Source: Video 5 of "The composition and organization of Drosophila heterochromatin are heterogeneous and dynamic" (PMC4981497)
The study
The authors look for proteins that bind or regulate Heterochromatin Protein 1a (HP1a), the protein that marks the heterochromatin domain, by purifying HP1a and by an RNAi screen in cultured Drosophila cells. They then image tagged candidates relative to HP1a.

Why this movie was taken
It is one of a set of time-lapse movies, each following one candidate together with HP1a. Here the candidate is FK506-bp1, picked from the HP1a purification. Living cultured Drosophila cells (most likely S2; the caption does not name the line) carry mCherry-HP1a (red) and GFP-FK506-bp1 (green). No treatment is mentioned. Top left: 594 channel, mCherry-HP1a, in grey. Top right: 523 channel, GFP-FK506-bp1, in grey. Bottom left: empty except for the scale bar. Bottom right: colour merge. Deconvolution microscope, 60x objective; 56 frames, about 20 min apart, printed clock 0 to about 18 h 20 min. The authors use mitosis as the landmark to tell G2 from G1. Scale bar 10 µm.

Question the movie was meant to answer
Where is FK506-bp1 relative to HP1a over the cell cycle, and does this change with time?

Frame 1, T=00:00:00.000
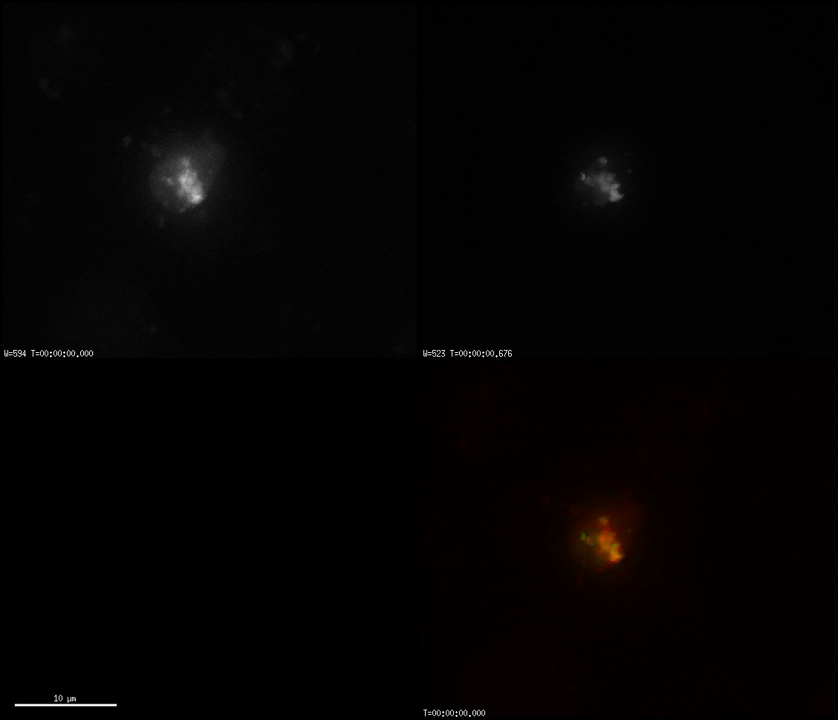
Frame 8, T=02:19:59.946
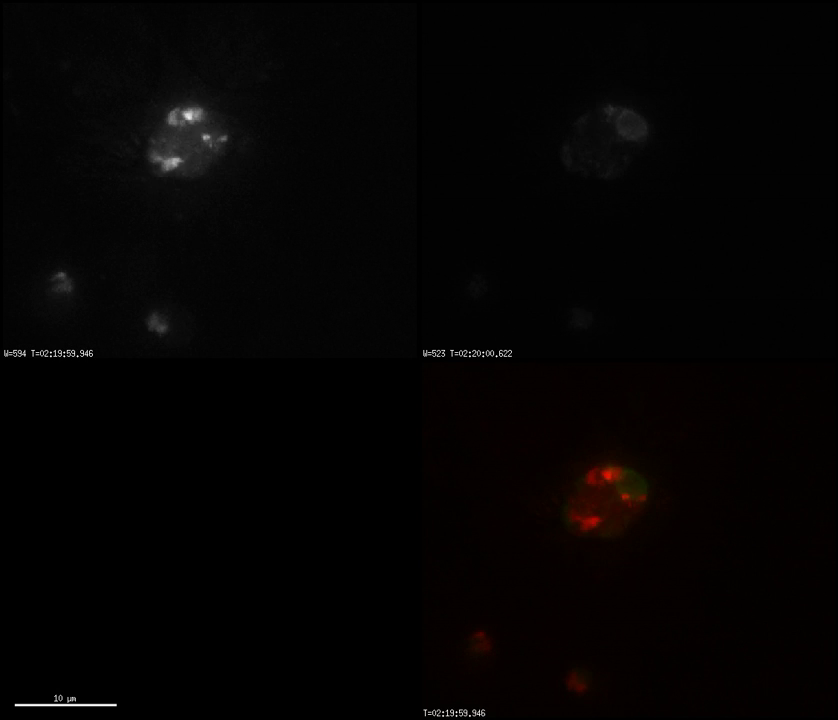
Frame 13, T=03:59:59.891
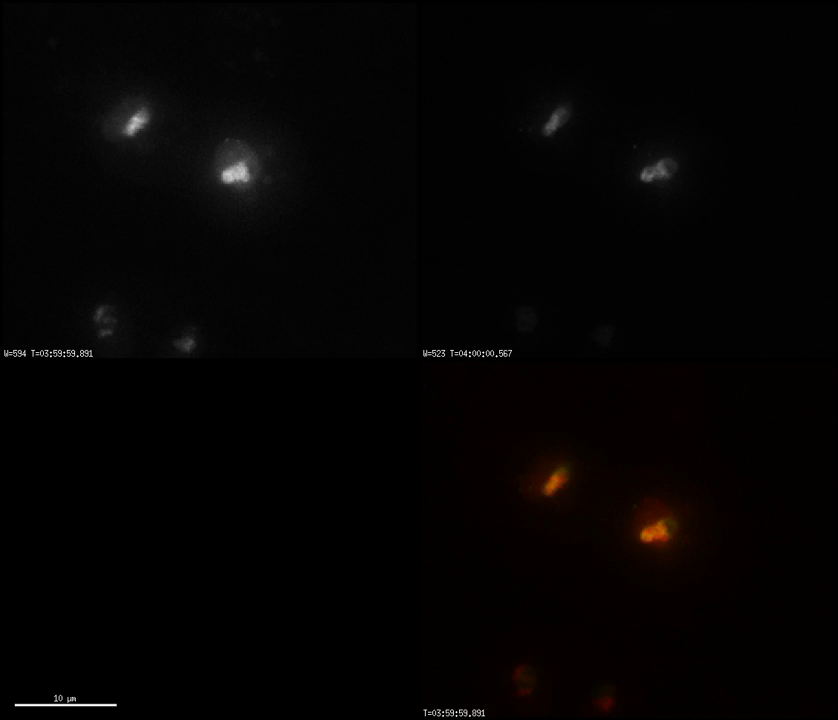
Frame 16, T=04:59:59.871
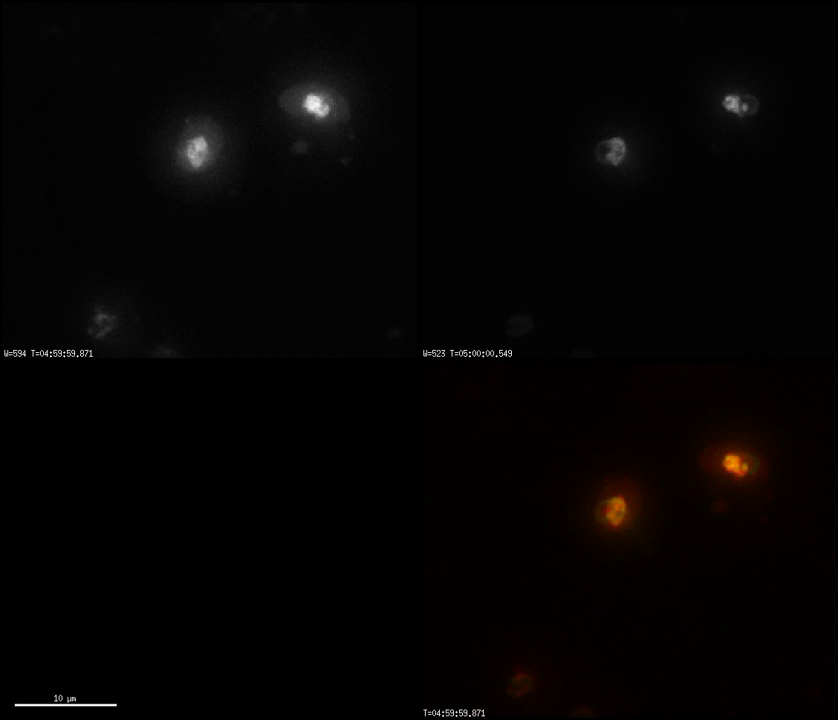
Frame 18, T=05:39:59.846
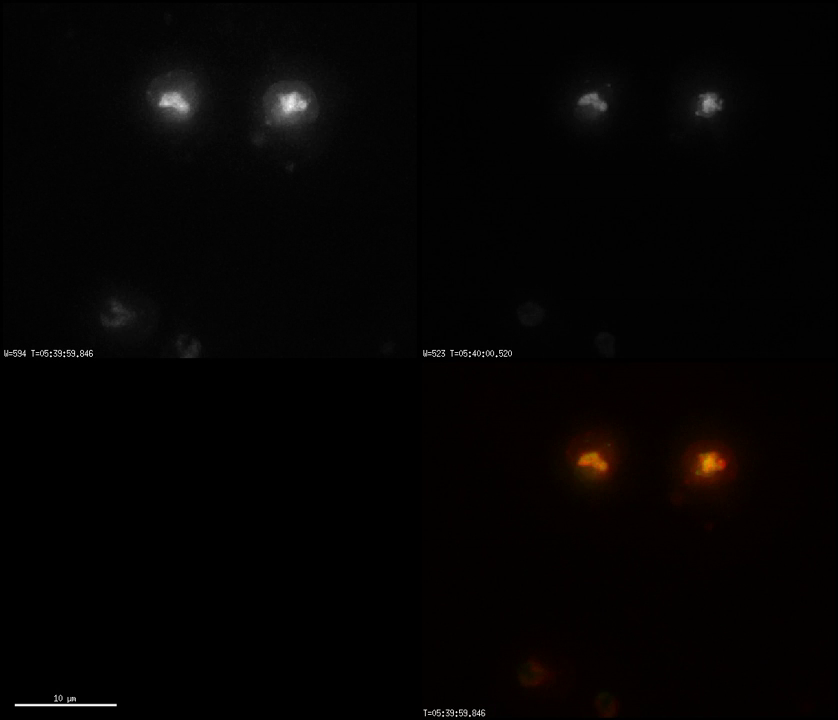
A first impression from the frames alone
FK506-bp1 leaves heterochromatin before HP1a does, ahead of division. FK506-bp1 covers the HP1a domain at 01:00, is weaker there by 01:20, and by 02:20 is at about 30% of its starting level on HP1a. HP1a is still bright in a sharply bounded nucleus. The notes record little change in summed signal between 01:20 and 02:20, and the level recovers after division, so bleaching is unlikely. The two proteins therefore unload in sequence, and HP1a alone is not enough to hold FK506-bp1. Inference: a late G2 or prophase switch, for example phosphorylation, weakens its binding. Only one division was seen, and 01:40 and 02:00 are poorly focused, so the speed is uncertain.

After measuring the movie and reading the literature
FK506-bp1 leaves heterochromatin before HP1a, as already reported
In the one fly cell filmed as it divides, the protein FK506-bp1 has almost gone from the densely packed part of the genome 20 minutes before the cell rounds up, while HP1a, the protein that marks that region, is still bright there; the paper's own legends already say so.

The event is real in the one division filmed. In the mother cell of Video 5, GFP-FK506-bp1 fills the HP1a domain for the first hour: about four times brighter there than in the rest of the nucleus, with the channels correlated at about 0.9. At 02:20, one frame before the cell is a round mitotic ball, HP1a is still bright in separate blocks, while green on them is 27-29% of its start. The block farthest from the nucleolus is at the level of the surrounding nucleus (8.4 against 8.8). Blocks beside the green nucleolus keep more, and spill-over cannot be separated from retention.

The usual artefacts do not explain this frame. Strong blurring of an earlier frame takes the green/red ratio from 0.37 to only 0.32; the measured value is 0.14. No channel shift restores overlap. Summed green changes by about 3% from 01:20, and the ratio recovers in the daughters.

The timing in the first reading does not hold. The fall at 01:20 is mostly common to both channels. The 01:40 frame looks like a blurred loaded nucleus and the 02:00 frame is close to a blurred unloaded one, so neither dates the loss. No second FK506-bp1 division exists in the movie: the ribbon-like nucleus at the end keeps its green and does not divide.

The other movies give a contrast, one dividing cell each. Lhr and XNP keep their enrichment on HP1a in the last frame before mitosis, and Odj and HP2 keep their ratio to HP1a: 4 of 4. Odj is still enriched when HP1a has begun to fall. The cells are not matched for prophase stage, so an order among partners is only suggested.

In this cell, HP1a alone did not hold most of the FK506-bp1. The opened HP1a domain suggests prophase. The cause is untested; phosphorylation is a guess.

The finding is not new. The legends of Video 5 and Figure 7-figure supplement 4 state that FK506-bp1 loses co-localization 20 minutes to 1 hour before HP1a is released, and the figure prints the same 2h20' frame. The Results passages and the Figure 7 cartoon leave it out, and no measurement was found. The nearest other paper opened, a prophase map in chicken cells, also has HP1-alpha leaving late and NPM1-linked nucleolar proteins leaving first, which makes the order unsurprising for a nucleoplasmin-like, nucleolar protein. What I add is numbers, artefact controls and the comparison.

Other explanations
1. Focus loss: accounts for frames 6-7 and most of the fall at 01:20; rejected for frame 8. 3%.
2. Bleaching or exposure change: rejected; summed green kept, ratio recovers. 1%.
3. Channel movement: exposures under 1 s apart, no shift restores overlap. 1%.
4. Peculiar single cell or tag/level effect: cannot be excluded from the pixels; the authors' range argues against. 5%.
Causes, if the order is right (all untested): phosphorylation of FK506-bp1, HP1a or histone, 40%; release driven by opening of the HP1a domain, 20% (simple dilution fails, since HP1a intensity is unchanged from 01:20 while green falls about 60%; and HP1a is also in separate blocks or dispersed in the Odj and HP2 cells without loss, a check, which counts somewhat against it); capture by the nucleolus or another site, 15% (the nucleolus peak, about 28-38, is well below the lost signal); other, 25%.

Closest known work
PMC4981497 (source, opened): same cell, same claim, same timing. Left as new: only the numbers, the artefact controls and the side-by-side comparison with four other candidates.
PMC8823707 (opened in passages): nearest other paper. In chicken DT40 cells HP1-alpha leaves chromatin late, after nuclear envelope breakdown, while NPM1-associated nucleolar proteins and others leave in earliest prophase; timing is not simply proportional to direct CDK1 phosphorylation. Same: ordered release with HP1 late. Differs: species and method; the passages read named no FKBP.
PMC4414354 (opened in passages): FKBP39 (FK506-bp1) has a nucleoplasmin-like fold, associates with histones/chromatin and is nucleolar; nothing on localisation through mitosis in the passages read.
PMC5476585 (abstract opening only): related yeast Fpr4 binds nucleosomes through its FKBP domain.
PMC5364692 (abstract only): PLK1 phosphorylation releases LSD1 from mitotic chromatin; an example of the proposed mechanism in another protein.

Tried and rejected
Loss starting at 01:20: not supported, both channels fall together. Dating the loss from frames 6-7: not possible, blur mimics both states. Blur, channel shift and bleaching as cause of frame 8: rejected. End of the movie as a second division: the upper cell's HP1a becomes ribbon-like, but green stays (ratio 0.56-0.63) and no mitosis is seen; it gives no repeat. Neighbour cells as bleaching reference: unusable, faint and moving. The first automatic Odj table lost the dividing cell; it was measured again with hand-placed regions, where the HP2 frame 25 region is cut short by movement.

